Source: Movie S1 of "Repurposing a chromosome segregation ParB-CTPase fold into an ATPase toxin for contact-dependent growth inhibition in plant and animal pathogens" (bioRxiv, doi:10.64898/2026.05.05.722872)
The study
The authors examine ToxB, a ParB-like domain found at the C-terminal end of CdiA proteins of bacterial contact-dependent inhibition systems. They produce it inside Escherichia coli to test whether and how it affects cells.

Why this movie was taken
It follows individual living cells while ToxB is produced. E. coli AB1157 carries the Erwinia amylovora toxB gene, VSVG-tagged, on plasmid pBAD33, switched on by arabinose (0.2% in the methods, 0.4% in the figure legend). Cells sit in a CellASIC microfluidic flow chamber fed with LB, then LB plus arabinose. Single phase-contrast panel, 100x objective, no fluorescent marker; cells look dark on grey. The printed clock runs from 60 to 105 min over 46 frames, about 1 min per frame, although the text says images were taken every 5 min. Whether clock zero is arabinose addition is not stated. The scale bar is unlabelled; the related figure uses 2 µm. The large round object at right is not identified.

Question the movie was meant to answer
What happens to the growth, division, shape and integrity of E. coli cells during ToxB production, and when?

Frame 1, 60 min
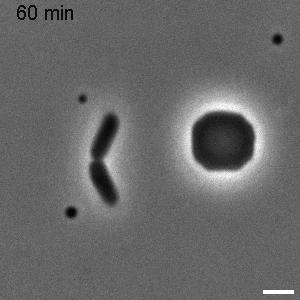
Two *E. coli* sister cells are finishing, or have just finished, a division: two smooth rods still touch end to end at their new poles, bent into a V at a deeply pinched junction. Phase contrast cannot show whether the septum has fully closed. Each cell is a dense cytoplasm held by an inner membrane, a thin peptidoglycan wall and an outer membrane. Normally the wall bears turgor while MreB-guided synthesis lengthens the rod, and FtsZ organises the septum at mid-cell once the chromosomes separate, roughly every 20 to 30 minutes in rich LB at 37 °C.

The experiment turns on ToxB inside the cells through the arabinose promoter, bypassing the delivery by which a CdiA protein would normally enter a target. Its ParB-like fold hints at nucleotide or DNA chemistry, but that is only a guess from fold; the movie can report growth, division, shape and lysis, not the molecular target.

At 60 min both cells look intact: evenly dark, so their contents are retained, with regular width and no bulge or filamentation. At about 3 µm each, if the bar is 2 µm, they are of ordinary length. How long ToxB has been made is unknown, as clock zero is undefined. The large round object is unidentified, so I draw nothing from it.

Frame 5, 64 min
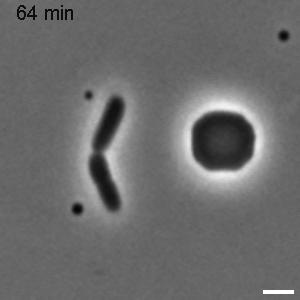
Both sisters are growing, and growth is speeding up, so ToxB has not visibly stopped cell enlargement. Each cell lengthens from about 3.1-3.2 to 3.8-4.0 µm (assuming the 2 µm bar), while width barely changes. That pattern fits turgor-loaded elongation with new peptidoglycan inserted along the side wall, probably still guided by MreB, rather than swelling of a weakened wall. The sisters keep a similar pace, so both remain metabolically active.

The pair gains about 4% per frame at first and 6-8% per frame by 63-64 min, more than steady exponential growth would give. Cells recovering from loading or a medium change would probably accelerate this way; uneven frame spacing could mimic it. Averaged at face value, the clock implies a doubling time near 13 minutes, faster than the usual 20 or so for *E. coli* in rich LB. Since the stated imaging interval is 5 minutes, the printed clock may run slow.

The cells stay joined at the pinched junction, and the lower sister gains a faint mid-cell waist by 64 min, probably an early septum. Even, dark cytoplasm argues against lysis. Any ToxB effect is either still subthreshold or falls on something growth does not immediately need.

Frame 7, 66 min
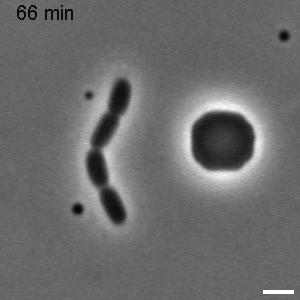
Both sisters now divide at mid-cell, so the division machinery still works despite any ToxB present. The lower sister leads: its constriction is plain at 65 min and by 66 min its cleft is as narrow as the older junction between the sisters, about 0.5 µm. The upper sister is barely indented at 65 min and about one third constricted at 66 min. The result is a chain of four compartments about 2.3-2.6 µm long. The near-equal halves suggest that FtsZ rings were correctly centred by the Min system and nucleoid occlusion, though phase contrast cannot show the rings, the DNA or septal closure. The compartments remain linked, probably because amidases have yet to split the shared septal wall.

Growth has accelerated further, to about 12% per frame, or more than a quarter in two printed minutes, implausibly fast for *E. coli*. At 5 minutes per frame this becomes a doubling time of about 30 minutes. In a companion film whose clock does run at 5 minutes per frame, cells making a toxic ToxB variant also double in about six frames, so 5-minute spacing is likely here. None of the compartments has lysed.

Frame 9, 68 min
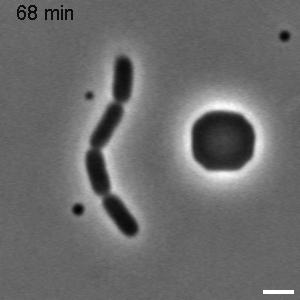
The four daughters are now elongating as separate rods, so the cells have come through a full round of division with growth intact. Each lengthens from about 2.3-2.6 to 3.1-3.3 µm, a gain of roughly a quarter, at a similar pace along the chain. Width stays even. The upper sister's new cleft narrows from about 0.74 to 0.47 µm within one frame, showing how fast these cells can finish constricting; its rounding poles are consistent with septal closure.

The daughters nevertheless do not come apart. The junction between the two founders, already deeply pinched at 60 min, still holds after a further round of division, so the cells are beginning to form a chain rather than separate. Their growth pushes the outer two outward while the chain flexes at the junctions. In a companion film of cells early in production of a toxic ToxB variant, daughters hinge apart and lie side by side within about three or four 5-minute frames of pinching, so attachment here looks prolonged, though chamber confinement could contribute.

The rate again gives about six frames per doubling, near 30 minutes if frames are 5 minutes apart. No cell shows a clear new waist. Synchronous growth and dense cytoplasm give no sign yet of arrest or leakage, though subtler damage to DNA or metabolism would be invisible here.

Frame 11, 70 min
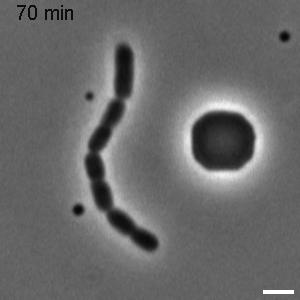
The second round of division is now under way while the cells keep growing, so ToxB has not blocked the start of septum assembly and inward wall synthesis. The three cells farther along the chain show shallow mid-cell waists by 69 min, which deepen by 70 min to about 0.8 µm, against a full width near 1.1 µm. The uppermost cell lags, with at most a faint waist, showing that synchrony is loosening, as ordinary variation between cells would allow.

Growth slips for the first time: the chain gains about 11% to 69 min but only 7% in the frame to 70 min. The daughters still hang together at all three older junctions, so none has separated since before 60 min.

The constricting cells reach about 3.8-3.9 µm, giving near-equal compartments of roughly 1.9-2.0 µm, shorter than the 2.3-2.6 µm of the last round. Each added about 1.3-1.4 µm since its last division. The "adder" size control known in *E. coli*, in which large newborns shrink toward a set size, could shorten them, as could slower nutrient supply or mild ToxB stress. Phase contrast cannot show septal closure or DNA segregation. None has lysed.

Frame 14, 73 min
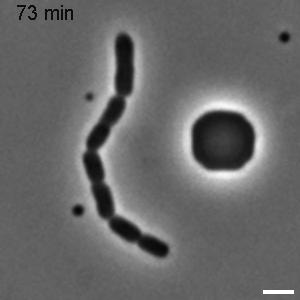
Growth has slowed sharply, and the second-round clefts have stopped narrowing. The four parent cells, counting each constricted pair as one, lengthen by only about 11% together over three frames, against 27% and then 20% over the previous two-frame intervals. Extension continues at about 5% per frame to 72 min, then almost stops by 73 min.

The three constricted cells hold waists of about 0.7-0.8 µm, barely changed from 70 min, whereas in the first round a cleft closed from 0.74 to 0.47 µm in a single frame. Either septal wall synthesis is stalling, or the septum closes inside while its wall is not split to form two free poles. The second would prolong chaining: in other *E. coli*, losing the septum-splitting amidases, their activators or the Tol-Pal system makes cells chain [PMC12440217]. The lagging uppermost cell, now about 4.1 µm long, still gains a shallow mid-cell waist, so constriction can begin.

A slowdown along the whole chain fits a shared limit on biosynthesis or energy, perhaps from accumulating ToxB, rather than a local wall defect. A medium switch could look similar, and uneven frame spacing could explain the growth rate. Width and dense cytoplasm are unchanged, so no cell is lysing.

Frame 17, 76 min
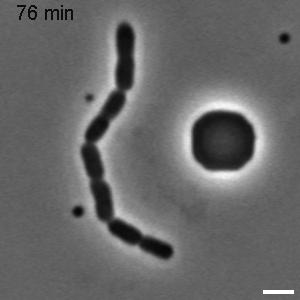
Growth is fading out unevenly. Over three frames the four parent cells together gain about 7%, mostly in the first frame, down from about 11% over the previous three, and almost nothing is added after 75 min. The third pair still lengthens by about 13%, the two outer cells by about 7-9%, and the second pair not at all. Shorter frame spacing alone would not produce such differences; cells crossing a toxic threshold at different times could, though a nutrient shortage remains possible.

The three older second-round clefts stay fixed at about 0.7-0.8 µm, even in the third pair, which keeps lengthening. Cleft narrowing therefore stopped before elongation did, and a shared shortage of energy or precursors does not fully explain it; final septal splitting may be specially affected. The uppermost cell's newer waist deepens only modestly, to about 0.9 µm, over frames in which an earlier septum would have finished. Because waists still form and extension stops soon afterwards, this is not the filamentation expected from an FtsZ block.

Widths stay even and the cytoplasm dense, so the envelopes look intact: growth inhibition in a persisting chain without visible lysis, probably from ToxB.

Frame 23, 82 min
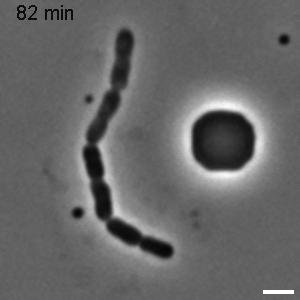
Growth inhibition is now giving way to loss of cell integrity. Both halves of the uppermost pair pale within one frame at 79 min, most clearly in the half nearer its neighbour, and both halves of the second pair follow at 81-82 min. The other two pairs stay dense, so this is not a focus change: the affected cells are probably losing cytoplasm through a leaky envelope. In a companion film of ToxB-producing cells filled with mCherry, that soluble protein vanishes from single cells within one 3-minute frame as they begin to pale and shrink. The first pair likewise shortens by about a tenth, as expected when turgor falls and the stretched wall recoils.

Neither pair bulges or bursts. The rods keep their outline, so the peptidoglycan probably remains largely intact while the membranes fail. That points away from a gross wall defect, but cannot show whether ToxB attacks membranes directly or kills through metabolic collapse.

Simultaneous fading of the two halves suggests that each of these pairs still shares one cytoplasm across an unfinished septum. Their mid-cell waists, about 0.8-0.95 µm, hardly change as density falls. The dense pairs no longer elongate. Staggered failure after arrest fits cell-to-cell differences in ToxB dose or tolerance.

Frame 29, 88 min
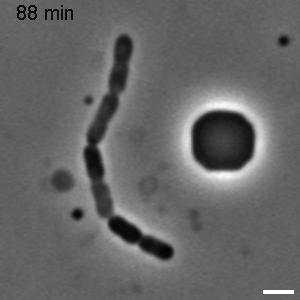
Loss of cell integrity is spreading cell by cell. The half of the third pair nearer the last pair begins to pale around 84-85 min, fades most by 86 min, then changes little; it shortens by more than a tenth, consistent with lost turgor. Its sister stays dense, so their septum has probably sealed, separating their cytoplasms. Yet the cleft between them is still about 0.7 µm wide, as it was at 73 min. The cytoplasm was therefore divided although the envelope was never pinched into two free poles, which supports a failure of daughter separation in this chain.

These sisters presumably inherited similar ToxB doses, so their different fates weaken my dose-difference explanation. Failure may be partly a chance event, as when a stressed membrane suddenly becomes permeable. In the last pair, the outer cell's middle turns very slightly paler by 87-88 min while its far pole turns slightly denser. Redistribution of the contents, perhaps crowded cytoplasm gathering beside a lighter nucleoid, fits this better than a leak. Its partner stays dark.

The second pair shortens by a further 5%. Pale cells remain grey, rod-shaped ghosts, so the wall holds and much material stays inside: leakage rather than explosive lysis. Dense cells show no clear growth.

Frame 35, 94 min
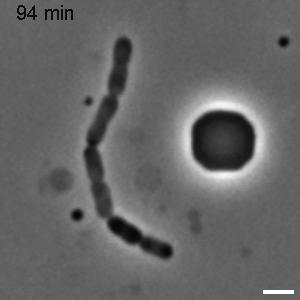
The last dense cell of the third pair now loses its contents too: it is still dark at 89 min, fades mostly by 90-91 min, then settles a little darker than its sister. The sealed septum therefore delayed this cell's failure by only about five frames. Similar inherited ToxB damage probably brings both sisters near failure, with chance setting the exact moment. The newly pale cell shortens by only a few percent, a weaker recoil than its sister's.

The outer cell of the last pair holds nearly constant density from 88 to 92 min, then pales abruptly at 93-94 min. A sudden drop fits a membrane that becomes permeable, like the earlier cells. Its far pole stays dense while the middle empties most, so some material is held there. Its partner remains dark overall, but from 92 min its middle becomes faintly lighter than its poles. Since this patterning appears in a cell that is still dense, it probably reflects reorganised contents, with ribosome-rich material at the poles beside a lighter nucleoid; phase contrast cannot identify either.

The different moments at which these two cells fail imply that their septum has sealed as well. The older ghosts hold their shape and remaining density, so their walls persist. No cell visibly grows or divides.

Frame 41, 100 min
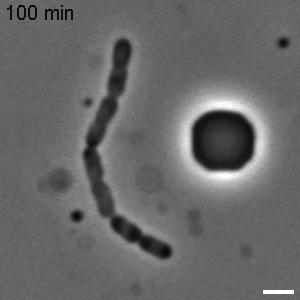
The last dense cell now loses its contents, so every cell in the chain has lost density without any visible bursting. The inner cell of the last pair stays dark through 96 min, its poles slightly denser than its middle, then drops abruptly by 97 min, fades further to 100 min and shortens by roughly a tenth. That fits a stressed envelope that becomes permeable, with the wall recoiling as turgor falls.

Both cells of this pair keep dense poles around a pale middle, unlike the more even older ghosts. In the inner cell that arrangement was faintly present before the drop and sharpens as the middle empties, so the contents probably reorganised first and then leaked, with polar material left behind. In a companion film of ToxB-producing cells with HU-GFP-marked DNA, a DNA-free pole stays dense while the DNA-containing region pales, which supports crowded cytoplasm or aggregates beside a nucleoid. Dense patches do not argue against permeability: companion cells with similar patches and pale middles have lost all their mCherry, and osmotically shocked *E. coli* can release GFP yet stay dark in phase contrast [PMC3869158].

The older ghosts barely change, so their walls persist. Growth arrest preceded failure by about three to twenty frames; ToxB remains the likely cause, though no uninduced control is shown.

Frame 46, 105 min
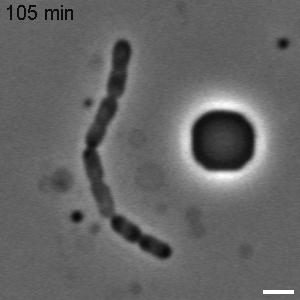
The chain has settled into a non-growing, still-joined state. No cell visibly elongates, deepens a septum, regains density or bursts over these five frames. Most ghosts keep their outline and residual grey, so their walls still hold shape and much material remains trapped after the initial loss. The palest ghost, in the third pair, loses a little more density at 102 min and looks slimmer, as a small smear appears beside its end. The smear may be expelled material, but passing debris could look the same.

The last pair's dense poles and pale middles are almost unchanged. Their middles are now about as pale as the older ghosts, so these two cells have probably leaked like the rest while holding material at their poles. Freely diffusing cytoplasm would even out within seconds, so the polar material is probably confined, perhaps as aggregated protein or crowded ribosomes excluded by a nucleoid.

Overall, growth accelerates and one division round completes; then clefts stall and growth stops by about 76 min, before a staggered loss of density without filamentation or explosive lysis. No junction formed in the movie, nor the one present at its start, ever comes apart, so the outcome is a chain of leaky cells. That fits ToxB disrupting daughter separation and growth before the envelope fails, but only a control, a permeability dye and a regrowth test could establish cause and death.

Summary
*E. coli* makes ToxB inside itself here, while turgor, wall synthesis and the septum machinery drive growth and division. From 60 to 69 min on the printed clock, two sister rods elongate at an accelerating pace and divide at mid-cell at 65-67 min, but the daughters stay joined. The four cells begin a second round of constriction at 69-70 min, yet those clefts stall at about 0.7-0.8 µm, although the first round's closed to about 0.5 µm within a frame or two. Growth slows from 70 min and stops by about 76 min, leaving a chain. Cells then lose optical density in abrupt steps: the first pair at 79 min, the second at 81-82 min, the two cells of the third at 84-86 and 90-91 min, and the two of the last at 93-94 and 97 min. The pale cells shorten yet remain rods, so their walls probably hold while their membranes leak. From 100 to 105 min nothing recovers. If frames are 5 minutes apart, as in two of the companion films, all of this took nearly four hours.

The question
The movie answers most of the sequence clearly. Growth and division continue through about 69 min, cleft narrowing stalls from 70-71 min, elongation ends by about 76 min, and density falls from 79 to 97 min. Shape changes mainly by chaining: daughters fail to separate at any junction, without filamentation, bulging or explosive bursting; compare 68, 76, 88 and 105 min. Pallor with shortening points to envelope failure, and companion ToxB-producing cells lose soluble mCherry within one frame as they begin to pale and shrink. The movie follows one chain without an uninduced control, toxin readout or permeability dye, and the companion films also show toxic ToxB, so it cannot prove that ToxB is the cause, that the cells are dead, or what the target is. Time since induction is also unknown.

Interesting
1. Second-round clefts stop narrowing while cells still lengthen, and sisters in the last two pairs later fail at different times, so their cytoplasms had probably sealed although their envelopes had not parted. Septal splitting may fail before growth does. The stall is clear, its cause uncertain. Test: label FtsZ, the amidases and the outer membrane during induction, beside an uninduced control.

2. The last pair develops dense poles and pale middles, faintly before its abrupt loss of density and strongly afterwards. Contents may segregate from the nucleoid first and remain trapped once the membrane leaks; in a companion film the dense pole is DNA-free. Confidence is moderate. Test: label DNA, ribosomes and aggregates together with propidium iodide.

3. Failure follows lineage: descendants of the upper founder pale before those of the lower. Inherited plasmid or toxin dose could explain this, but the order also largely follows position along the chain, and the third pair's sisters fail about five frames apart. Confidence is low, from one chain. Test: track many lineages with tagged ToxB and a permeability dye.

